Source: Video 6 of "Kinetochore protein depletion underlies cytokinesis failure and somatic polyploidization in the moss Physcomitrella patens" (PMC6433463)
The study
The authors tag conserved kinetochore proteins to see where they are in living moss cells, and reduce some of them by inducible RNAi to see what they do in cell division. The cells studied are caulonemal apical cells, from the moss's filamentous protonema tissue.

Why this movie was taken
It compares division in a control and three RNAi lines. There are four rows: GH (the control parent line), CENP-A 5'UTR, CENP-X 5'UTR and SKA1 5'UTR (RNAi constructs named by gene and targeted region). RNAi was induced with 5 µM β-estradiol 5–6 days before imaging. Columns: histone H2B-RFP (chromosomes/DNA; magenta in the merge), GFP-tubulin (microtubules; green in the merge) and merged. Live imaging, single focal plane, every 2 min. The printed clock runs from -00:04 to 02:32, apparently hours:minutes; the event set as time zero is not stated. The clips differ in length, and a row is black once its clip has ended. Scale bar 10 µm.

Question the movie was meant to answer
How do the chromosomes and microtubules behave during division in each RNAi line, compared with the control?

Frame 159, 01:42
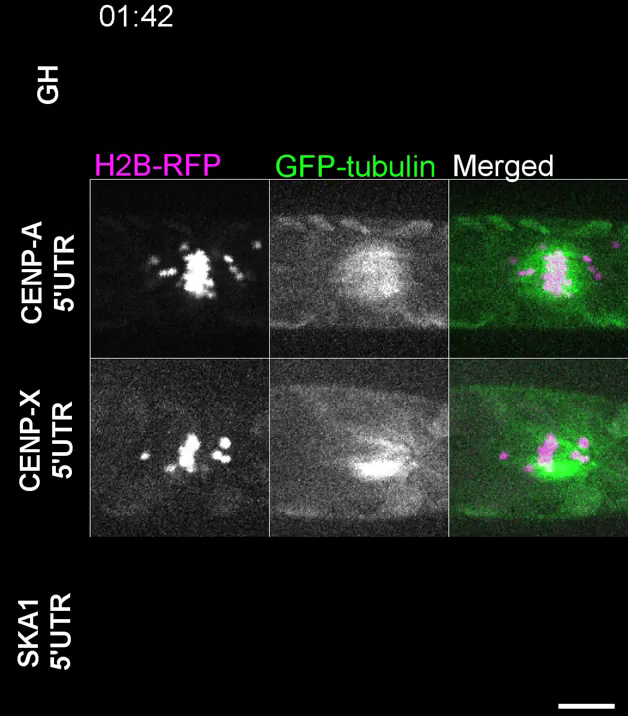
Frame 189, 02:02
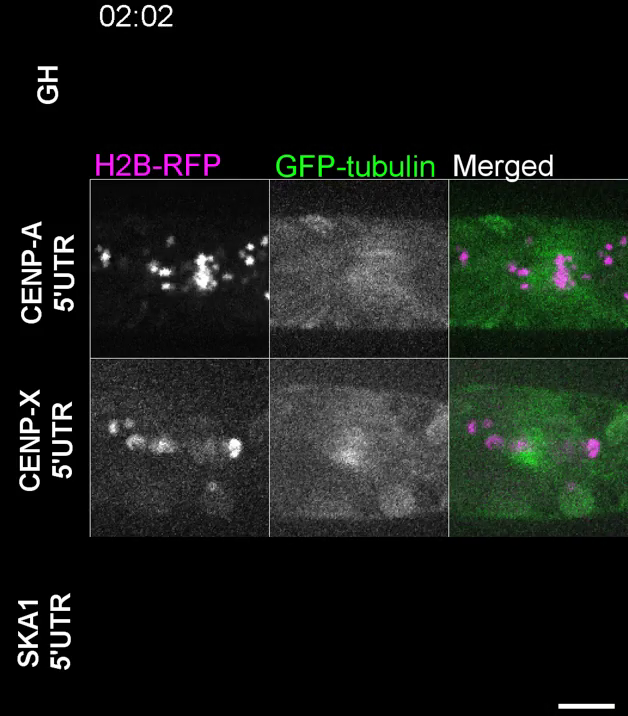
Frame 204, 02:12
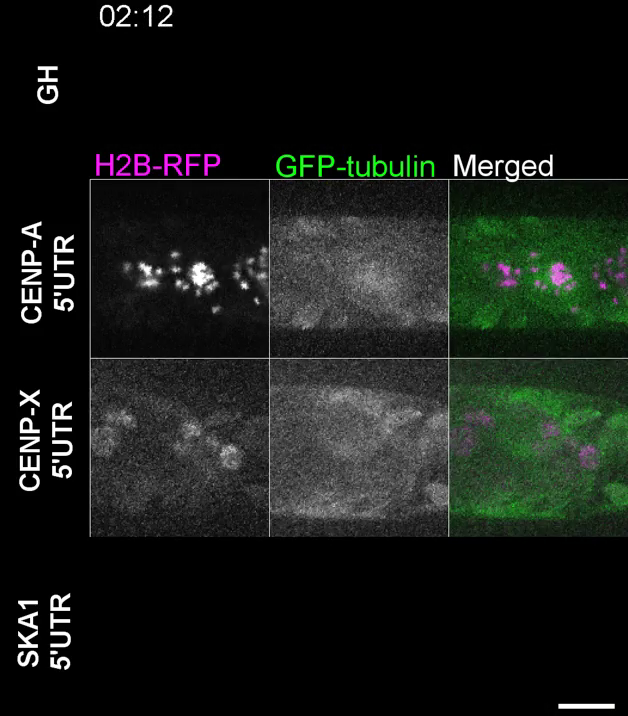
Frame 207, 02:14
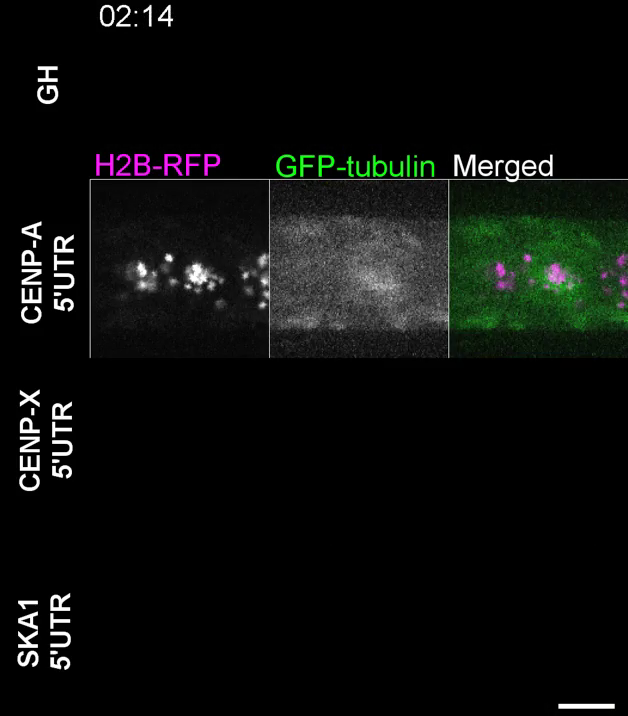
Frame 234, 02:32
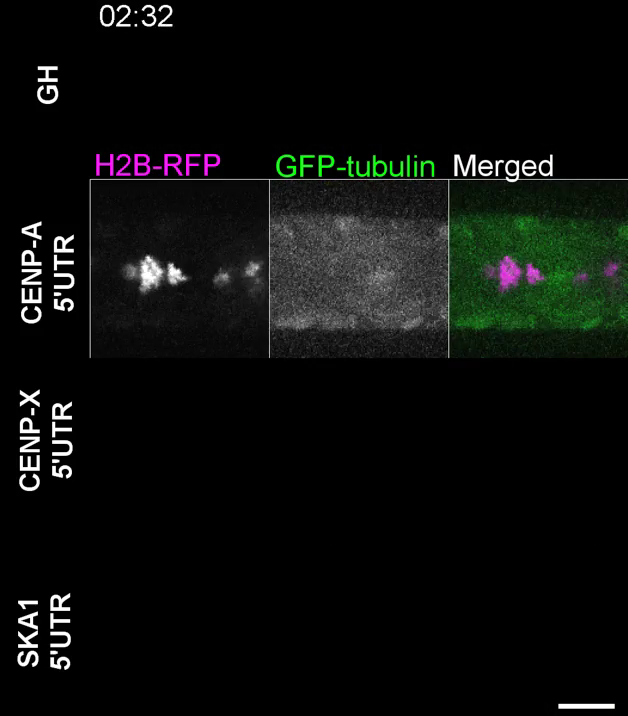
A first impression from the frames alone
Spindle loss is uncoupled from chromosome decondensation. Seen: the spindle falls to a faint haze at about 01:54-01:58, but the chromosomes are still bright and compact at 02:32, more than half an hour later. In the CENP-X cell, chromatin rounds and dims within roughly 15-20 minutes of plate dispersal. Inference: either mitotic exit in the CENP-A cell is partial, with cyclin-dependent activity falling enough to dismantle the spindle but not to decondense chromatin, or the spindle failed while the cell was still in mitosis, perhaps because microtubule generation collapsed or through light damage. The notes favour slippage; this order is the main evidence against a simple version of it.

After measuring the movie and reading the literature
Weak spindle persists through a prolonged, messy anaphase
In one moss cell short of the centromere protein CENP-A, the division spindle fades sharply but leaves a small microtubule body between the spreading chromosomes for another half hour, so their staying compact looks like a slow, faulty anaphase and not like chromosomes left behind after the spindle has gone.

The tests that would decide this, cyclin B and envelope reporters and a low-light repeat, cannot be run on these movies. The finding rests on one cell.

In that CENP-A RNAi cell, spindle tubulin halves between 01:54 and 01:58 with cytoplasm, background and H2B sharpness steady. But it does not vanish. A weak body persists, refocuses in the midzone at 02:14-02:22 and is nearly gone only at 02:28-02:32, 0-4 min before the clip ends. The plate still holds most in-plane chromatin at 02:08-02:10 and then splits into two masses. The clip therefore does not show chromosomes outlasting all spindle microtubules by half an hour. 'Uncoupling' is not supported.

Some measurements go against a plain slow anaphase. The remnant is below 25% of plateau from 02:02, and plate break-up comes about 12 min after the tubulin step. The CENP-X cell passes 50% and 25% of its plateau at the same clock times, yet its chromatin dims by 02:10. Timed from plate break-up instead, the two cells are not distinguishable: 20-30 min against a 22-min window.

Prolonged compaction is seen in 3 of 3 failing cells of Videos 7 and 8 and in 0 of 5 completing cells. In the Video 7 CENP-A exon cell tubulin is below 50% at 30 min, and chromatin rounds at 48-52 min, so tubulin decline ahead of rounding recurs, without a sharp step. In the Video 7 SKA1 cell the two are about simultaneous (44; 44-50 min). A counter-example is the failing SKA1 cell of Fig 2B, already two smooth masses at 00:08; its lagging was brief.

The paper pictures this cell at 02:22 with a green centre. Its plots hold a CENP-A 5'UTR cell at about 116 min to anaphase and a failing one with about 36 min of lagging, which sum to the clip's last time, 152 min. I infer, without source data, that the authors scored this interval as anaphase with lagging chromosomes. Fig 2-supp 2, Fig 1-supp 1 and the reporting form do not address it.

Seen: a fading but persistent central body, late plate splitting, compact chromatin. Untested: why. The nearest tested idea is in flies and human cells, where unseparated chromosomes hold back decondensation through Cyclin B1-Cdk1. Extending it to moss is a hypothesis from a few cells. Partial exit, metaphase spindle failure and light damage stay open.

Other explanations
1. Partial mitotic exit (spindle dismantled, chromatin not): about 15%. For: tubulin step about 12 min before plate break-up; compact chromatin at 02:32; remnant under 25% of plateau. Against: central body refocuses at 02:14-02:22; no CDK readout.
2. Spindle failure in metaphase, including light damage after about 2 h: about 15%. For: slow tubulin decline from 01:36 with the plate intact to 02:08; CENP-X spindle declines on nearly the same timetable. Against: two-sided separation follows; cytoplasmic GFP flat across the step. Untested: no low-light movie.
3. Focal-plane or tilt effect as main cause: about 5%. For: single plane; in-plane H2B sum falls 223 to about 130. Against: H2B edges stay sharp across the step.
4. Bleaching or display scaling: unlikely for the step; median GFP drifts only 78 to 68 late.

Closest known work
Nearest: PMC6433463 (source; opened): same cell, with delay, lasting lagging chromosomes and central arrays pictured. Left as new: only that compaction is prolonged and ends late, pictured there but not named or timed in the passages read.
PMC6706241 (opened in passages): fly and human cells; unseparated chromosomes keep Cyclin B1-Cdk1 active and delay decondensation. Same logic; tested there, untested here. New would be only the plant case.
PMC5569077 (opened in passages): trailing chromatids delay nuclear-envelope reassembly in fly neuroblasts.
PMC11794483 (opened in passages): plant kinetochore review; no delayed decondensation in the passages returned.
PMC3305350 (title and opening only): slippage in budding yeast; not close.

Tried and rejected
Spindle truly gone at 01:58: rejected. Bleaching as cause of the step: rejected.
Automatic rounding times failed for both Video 7 failing cells: 18 min for SKA1 is a single small compact chromosome, and 76 min for CENP-A exon excludes objects at the panel edge; the largest-object series and the frames were used instead. For completing cells the same measure gave 4, 6 and 4 min in Video 7, but it scores shape, not decondensation itself.
Video 8: integrated tubulin (1877 to 1053 at 60 min) is inflated by cell-wide signal, and H2B shares its channel with FM4-64; only the frames were used for its failing cell.
My first report said early spindle loss occurs in none of the failing cells; withdrawn, since the CENP-A exon cell is below 50% of its starting tubulin at 30 min, before rounding. Peak tubulin in Video 7 is display-saturated.

